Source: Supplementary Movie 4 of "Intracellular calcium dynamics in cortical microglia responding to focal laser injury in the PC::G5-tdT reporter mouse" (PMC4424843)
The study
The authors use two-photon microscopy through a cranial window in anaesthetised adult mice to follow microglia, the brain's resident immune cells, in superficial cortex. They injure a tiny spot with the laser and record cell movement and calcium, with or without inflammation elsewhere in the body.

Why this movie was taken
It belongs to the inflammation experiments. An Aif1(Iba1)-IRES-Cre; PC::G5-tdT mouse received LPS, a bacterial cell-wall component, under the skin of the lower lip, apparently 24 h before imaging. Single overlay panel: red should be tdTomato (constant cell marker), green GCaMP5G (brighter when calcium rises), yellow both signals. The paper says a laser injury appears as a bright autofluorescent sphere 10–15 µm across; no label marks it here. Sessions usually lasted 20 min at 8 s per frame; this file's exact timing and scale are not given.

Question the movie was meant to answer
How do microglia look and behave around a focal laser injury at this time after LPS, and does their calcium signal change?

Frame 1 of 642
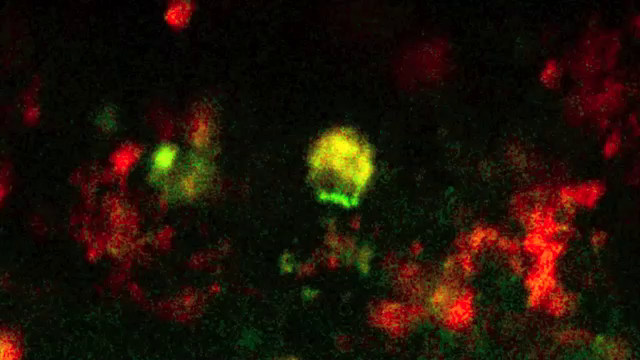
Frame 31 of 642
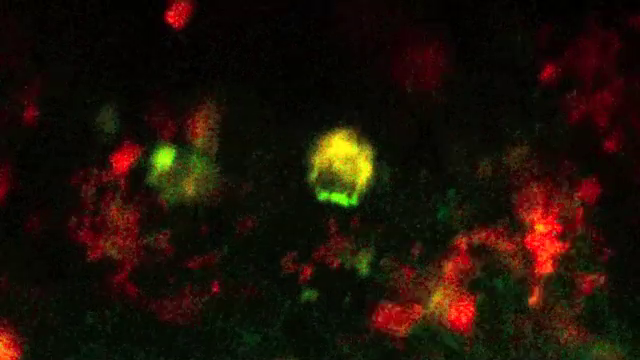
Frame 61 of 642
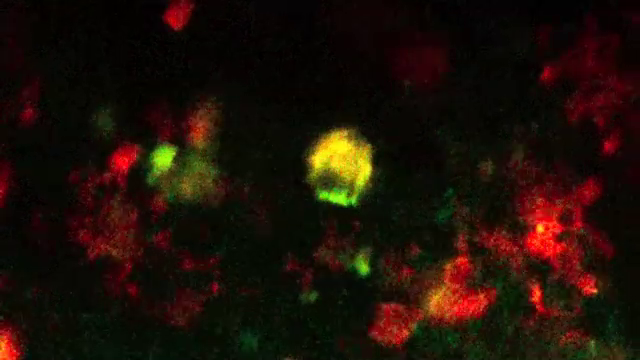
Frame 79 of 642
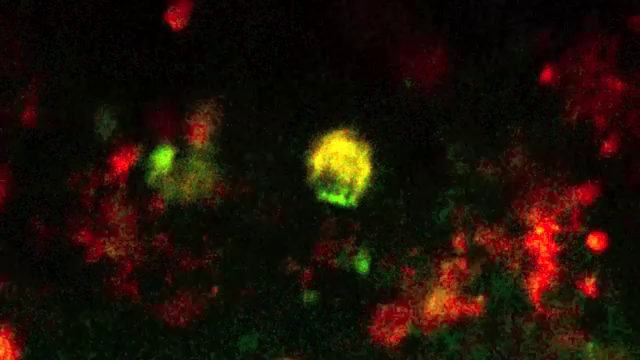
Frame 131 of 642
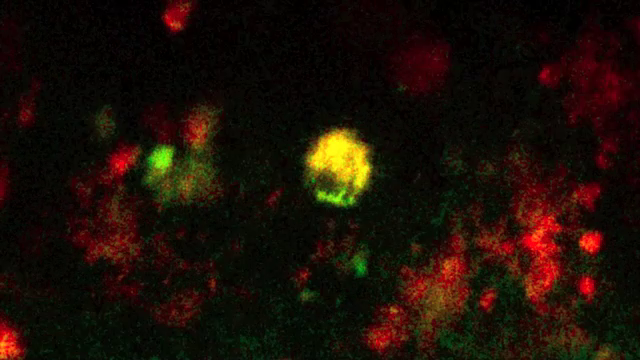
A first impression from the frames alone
Labelled processes near the burn thin out instead of converging, a possible switch from attraction to retraction. Seen: at frame 1 a loose group of tdTomato and mixed-signal fragments lies directly below the burn. By about 200-300 most of its tdTomato is gone, leaving a GCaMP-channel spot. The neighbour fills much of the space toward the burn at 1-146, but that space is nearly empty of tdTomato by 402-459. Established: resting microglia normally send processes to ATP via P2Y12; in inflamed microglia, loss of P2Y12 and gain of adenosine A2A signalling can turn this into retraction. Inference: the LPS-exposed cells may be withdrawing from the burn, not merely failing to respond. Field-wide tdTomato loss and focus drift are serious competitors.

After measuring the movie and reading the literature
Fading near a burn, withdrawal not shown
In one mouse given LPS, red-labelled microglial material near a laser burn fades without gathering at the burn; dye bleaching and slow field movement probably explain most of it by the end, but a small patch below the burn fades faster than they predict early on.

What this movie cannot settle comes first: there is no z-stack, no bleach-free marker and no unburned 24 h LPS field. It is one burn in one movie. Bleaching alone also fails to explain the early loss below the burn.

The question is whether LPS-activated microglia pull away from a burn instead of reaching for it. The first reader saw fragments below the burn vanish and the neighbour's burn side empty out.

Fading is field-wide. Labelled cells lose roughly half their red by frames 400-440, and the authors show strong tdTomato bleaching in 20 minutes. By the end, all 6 comparison regions have lost at least 0.6 as much as the patch. Earlier, at frames 200-240, only 2 of 6 reach half of its loss, and 4 of 111 brightness-matched blocks are as dim. The patch therefore does fade early, and the cause is not established.

Does it withdraw? The measures disagree. One red centroid is steady; a tighter one moves 13 px down, as does its green spot, while the patch's overall green centroid moves 4 px. The burn's top edge does not move. But 6 of 6 other landmarks also end 5.6-12.8 px lower, including structures above the burn that thereby come closer to it. A shared downward movement of field or focus fits that better than repulsion.

Of two neighbours, the left cell shows no near-far difference. The lower-right cell loses more red on its burn side, but the loss follows image height as well as it follows distance from the burn, and starting brightness is at least as good a predictor. The top-right cell shows the same height trend. One lower-right lobe retreats and then returns, and others change shape in several directions. I first relied on its flat green signal; green turned out to track red poorly, so that argument is weak.

What is seen is lack of convergence, which the paper already calls an 'aberrant response' with 'non-directional movements'. The A2A/P2Y12 reversal is published biology but was not measured or blocked here.

I conclude that bleaching, shared movement and undirected crawling explain most of the thinning by the end (about 65%, inference). Active withdrawal is about 10% likely. Z-stacks with a stable marker in several 24 h LPS animals, with and without a burn, would decide.

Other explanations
1. Local focus change at the patch: about 45% as a contributor. For: the lower part of the burn changes while its top edge stays fixed, and landmark shifts are uneven. Against: a green spot stays visible. No z-stack.

2. Non-directional rearrangement of the lower-right cell: about 60% as a contributor. For: lobes advance and recede; authors' legend. Against: mean red radius rises 16 px.

3. Active withdrawal from the burn: about 10%. For: early excess loss in 1 patch, a red gradient in 1 of 2 neighbours, a 13 px downward move of the patch by two of four measures. Against: no gradient in the other neighbour, shared movement of 6 of 6 landmarks, lobe return. The missing green gradient in the lower-right cell is weak evidence: green and red changes correlate only 0.23-0.29 there. A2A or P2Y12 involvement is untested.

4. Loss of material damaged by the burn: about 10%. It predicts fading nearly in place. Against: retained green.

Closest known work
PMC4424843 (opened, source, nearest): same movie; reports absence of a directed response, non-directional movement, and bleaching. Left as new: only the faster early fading of one patch, of unknown cause.
PMC7290360 (opened, review): states that ADP-driven extension reverses to retraction in inflammation through A2A upregulation and P2Y12 downregulation, citing Orr et al. 2009 (not opened). Same idea; no receptor was tested here.
PMC10217139 (opened in passages): two-photon imaging of microglia after systemic LPS, on vessel contact days later, not a burn.
Gyoneva et al. 2014, cited by the source: not found in the searches, not read.
PMC13476746 (abstract opening only): migration to laser lesions over 72 h.

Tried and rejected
Green as an independent check: no near-far green gradient in the lower-right cell (rho -0.02), but green follows red changes only weakly (0.23-0.29) and fades too, so I no longer use it as strong evidence. My first statement that the patch does not recede failed a tighter measure. Ring/far ratio: finds convergence in Movie 3 and more weakly in Movie 5, but barely registers the visible front in Movie 6; main-movie values stay 0.8-1.3 beyond 60 px. Whole-field distance vs retention: rho 0.19, falling to 0.07 (p 0.30) without the patch. Changing the background offset by -2 or +3 left the W3 counts much the same: 1 or 3 of 6 regions reach half. Negative-plateau bleach fits of the lower-right cell and its noisy green centroid were discarded. Black-banded frames 469-471 were excluded.

